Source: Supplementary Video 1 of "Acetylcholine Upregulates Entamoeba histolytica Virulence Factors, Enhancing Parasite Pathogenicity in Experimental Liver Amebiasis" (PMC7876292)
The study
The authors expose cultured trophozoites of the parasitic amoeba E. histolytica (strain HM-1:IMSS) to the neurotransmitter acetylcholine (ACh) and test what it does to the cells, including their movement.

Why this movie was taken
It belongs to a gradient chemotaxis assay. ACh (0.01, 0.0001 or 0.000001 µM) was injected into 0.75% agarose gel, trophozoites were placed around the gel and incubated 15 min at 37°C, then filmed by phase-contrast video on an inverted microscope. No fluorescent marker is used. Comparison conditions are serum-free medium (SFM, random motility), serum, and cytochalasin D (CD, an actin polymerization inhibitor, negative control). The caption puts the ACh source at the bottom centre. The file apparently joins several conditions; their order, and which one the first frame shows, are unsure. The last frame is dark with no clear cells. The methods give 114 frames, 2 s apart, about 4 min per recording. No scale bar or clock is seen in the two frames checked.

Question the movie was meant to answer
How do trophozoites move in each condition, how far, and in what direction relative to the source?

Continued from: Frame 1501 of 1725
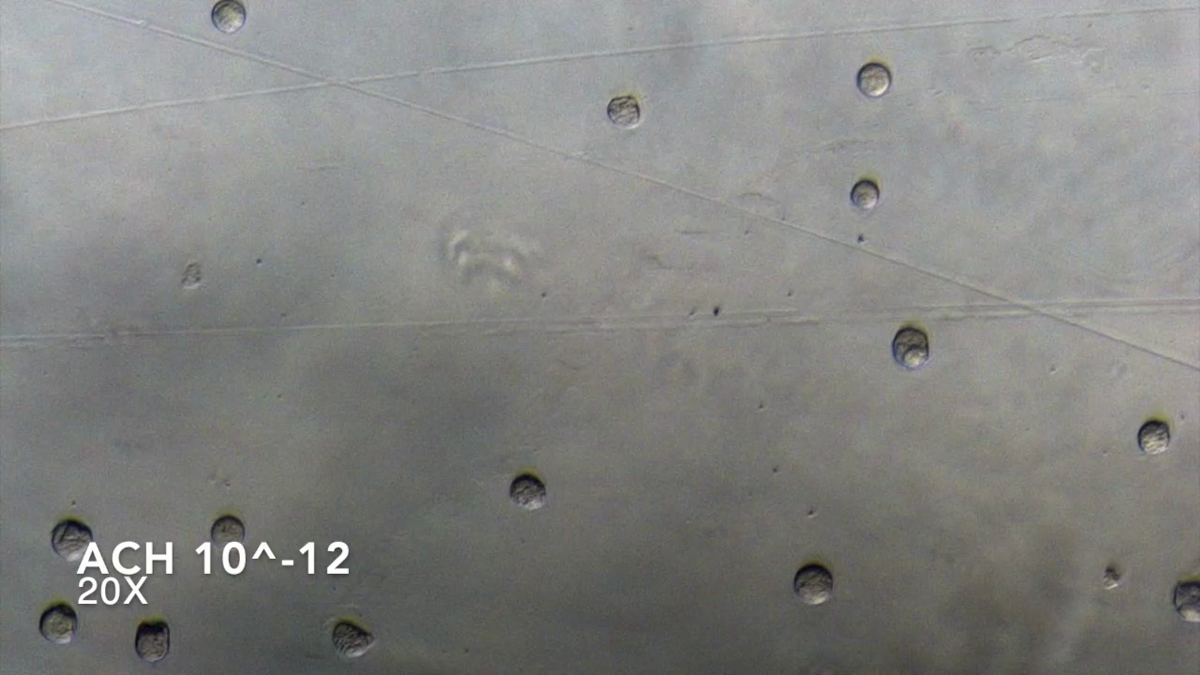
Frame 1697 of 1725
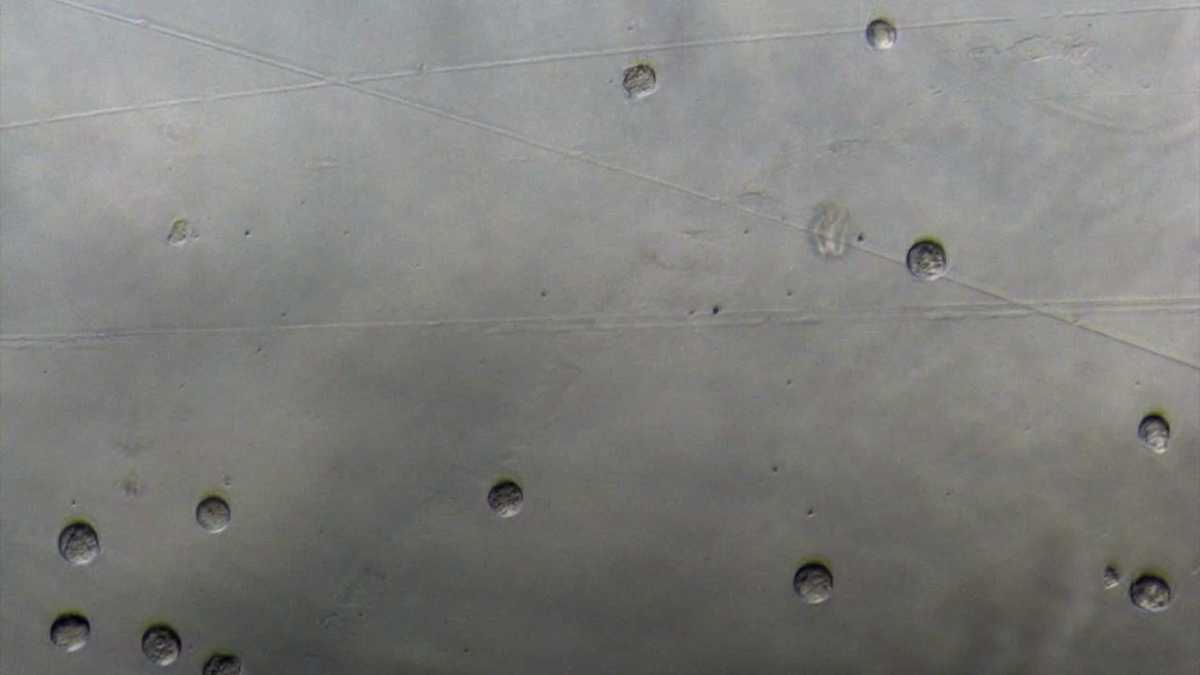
At the lowest ACh dose, the trophozoites still make independent moves, but the largest displacements are away from the stated source and look partly passive. Three right-side cells shift that way together, mostly early: one leaves the field, another ends over four diameters away, and a third goes about three before slipping back to a little over two. The latter two move back briefly in step, and the third loses sharp focus before resharpening and halting, as if it lifted, drifted in flow and reattached. It also ends round, its source-facing lobe gone. A small granular body drifts steadily the same way.

Other cells support true crawling. The lower-left traveller continues sideways for over three diameters, with a slight approach to the source that takes it out of view; a cell, probably the same one, reappears later at that edge. On the right, a cell advances steadily sideways by about a diameter toward a fixed small body. A neighbour farther from the source repeatedly throws out and withdraws a pointed projection without travelling. Actomyosin traction thus persists without consistent source-directed steering, so attraction to ACh is not evident here.

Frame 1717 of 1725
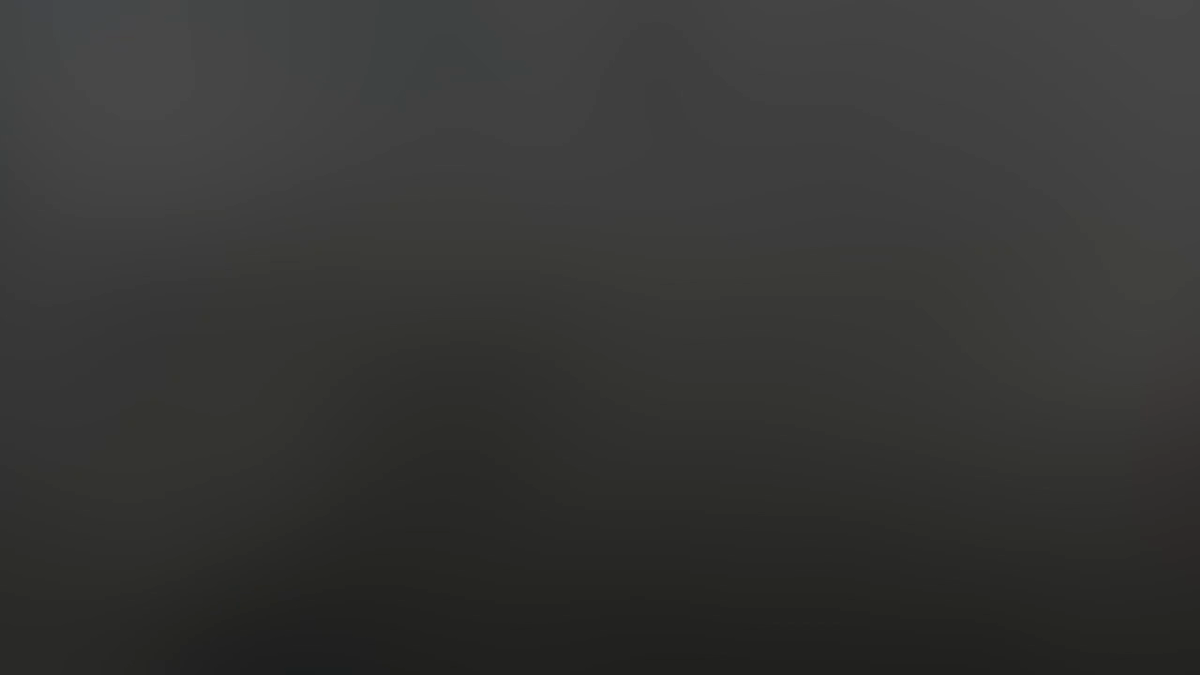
The trophozoites at the lowest ACh dose show no further movement: they are still round and in the same places until a whole-field fade and blur hides them. That loss of detail is the video ending, not lysis, detachment or a response to ACh.

Across the recordings, the cells keep crawling or reshaping in every condition except cytochalasin, where drift and pivoting replace sustained fronts. This fits the need for actin polymerization to turn contractile deformation into travel. In the ACh fields, headings stay mixed. Only the middle dose shifts toward the stated source side, by about 0.7 diameter on average, and floating bodies there moved the same way early on. The positive control and the other two doses shift slightly the opposite way, by about 0.3 to 0.5 diameter, so a net shift of this order can arise without attraction. By eye, then, the movie supports active motility but not clear attraction. An effect of ACh on speed could still emerge from tracking many more cells and subtracting drift, and the 15 minutes before filming may have hidden an early response.

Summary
*E. histolytica* trophozoites crawl when myosin-driven pressure pushes endoplasm into blebs or pseudopods, new actin stabilizes one front, and the rear retracts as a uroid. That mechanism is known from other work; the movie shows the shape changes. Only frame numbers are given because the joined recordings show no clock.

In the negative control, probably serum-free medium (frames 21 to about 331), one cell fills a front, thins its rear and travels about a body length, while its neighbour cycles through competing lobes. In the positive control, probably serum (about 340–604), trophozoites renew fronts, touch and separate, with mixed headings and a slight net shift away from the stated source. Under cytochalasin (about 625–900), cells are mostly round, drift, pivot at contacts and deform, but sustain no front.

In ACh labelled 10^-8 (901 to about 1157), cells reshape and take short, mixed steps. At 10^-10 (about 1183–1426), most travellers end nearer the stated source side. At 10^-12 (about 1453–1699), headings diverge and some large displacements look passive. The video then fades.

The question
The movie answers this partly. Trophozoites crawl in the serum-free, positive-control and ACh fields, usually about one diameter or less, with a few travelling three or more. Cytochalasin removes sustained fronts, yet one large cell drifts about three diameters by 705, and two small ones drift steadily for about ten of their own diameters along nearly parallel lines (646–897), so distance alone misleads.

At 10^-10 (1185–1397), seven of ten followed cells shift toward the stated source side, 0.7 diameter on average for all ten. Their paths are parallel, none comes more than about one diameter nearer to the bottom centre, and floating bodies move the same way early on. At 10^-8, at 10^-12 and in the positive control, the net shift is 0.3 to 0.5 diameter the other way. Attraction at 10^-10 is therefore possible, but not shown. Differing magnification, few cells, no scale bar and 15 unseen minutes prevent a firm comparison of speed or dose.

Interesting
First, cytochalasin-treated trophozoites still become oval or bean-shaped without travelling (793–897). Residual myosin tension could be squeezing a cortex that cannot consolidate a front. I am moderately sure they deform, less sure why, since tumbling also changes outlines. Adding a myosin inhibitor and imaging cortical actin and myosin in three dimensions would test this.

Second, touching trophozoites swing round each other and can separate, with and without cytochalasin (433–604, 709–897). One pair under cytochalasin parts, touches again and then separates for good (802–850). Cell-to-cell adhesion may redirect movement and outlast blocked actin polymerization. The pivoting is clear, its cause uncertain. Blocking the Gal/GalNAc lectin and tracking pairs under controlled flow would help, although this lectin has also been proposed as an ACh receptor (PMC10228505), so the test should be done without ACh.

Third, almost round trophozoites can travel persistently: one at 10^-12 advances about two diameters toward the source while floating bodies sweep the other way (1453–1501). Fronts may be hidden beneath the body. I am fairly confident of active traction, less so of hidden fronts. TIRF imaging of labelled actin with traction-force measurement could reveal them.

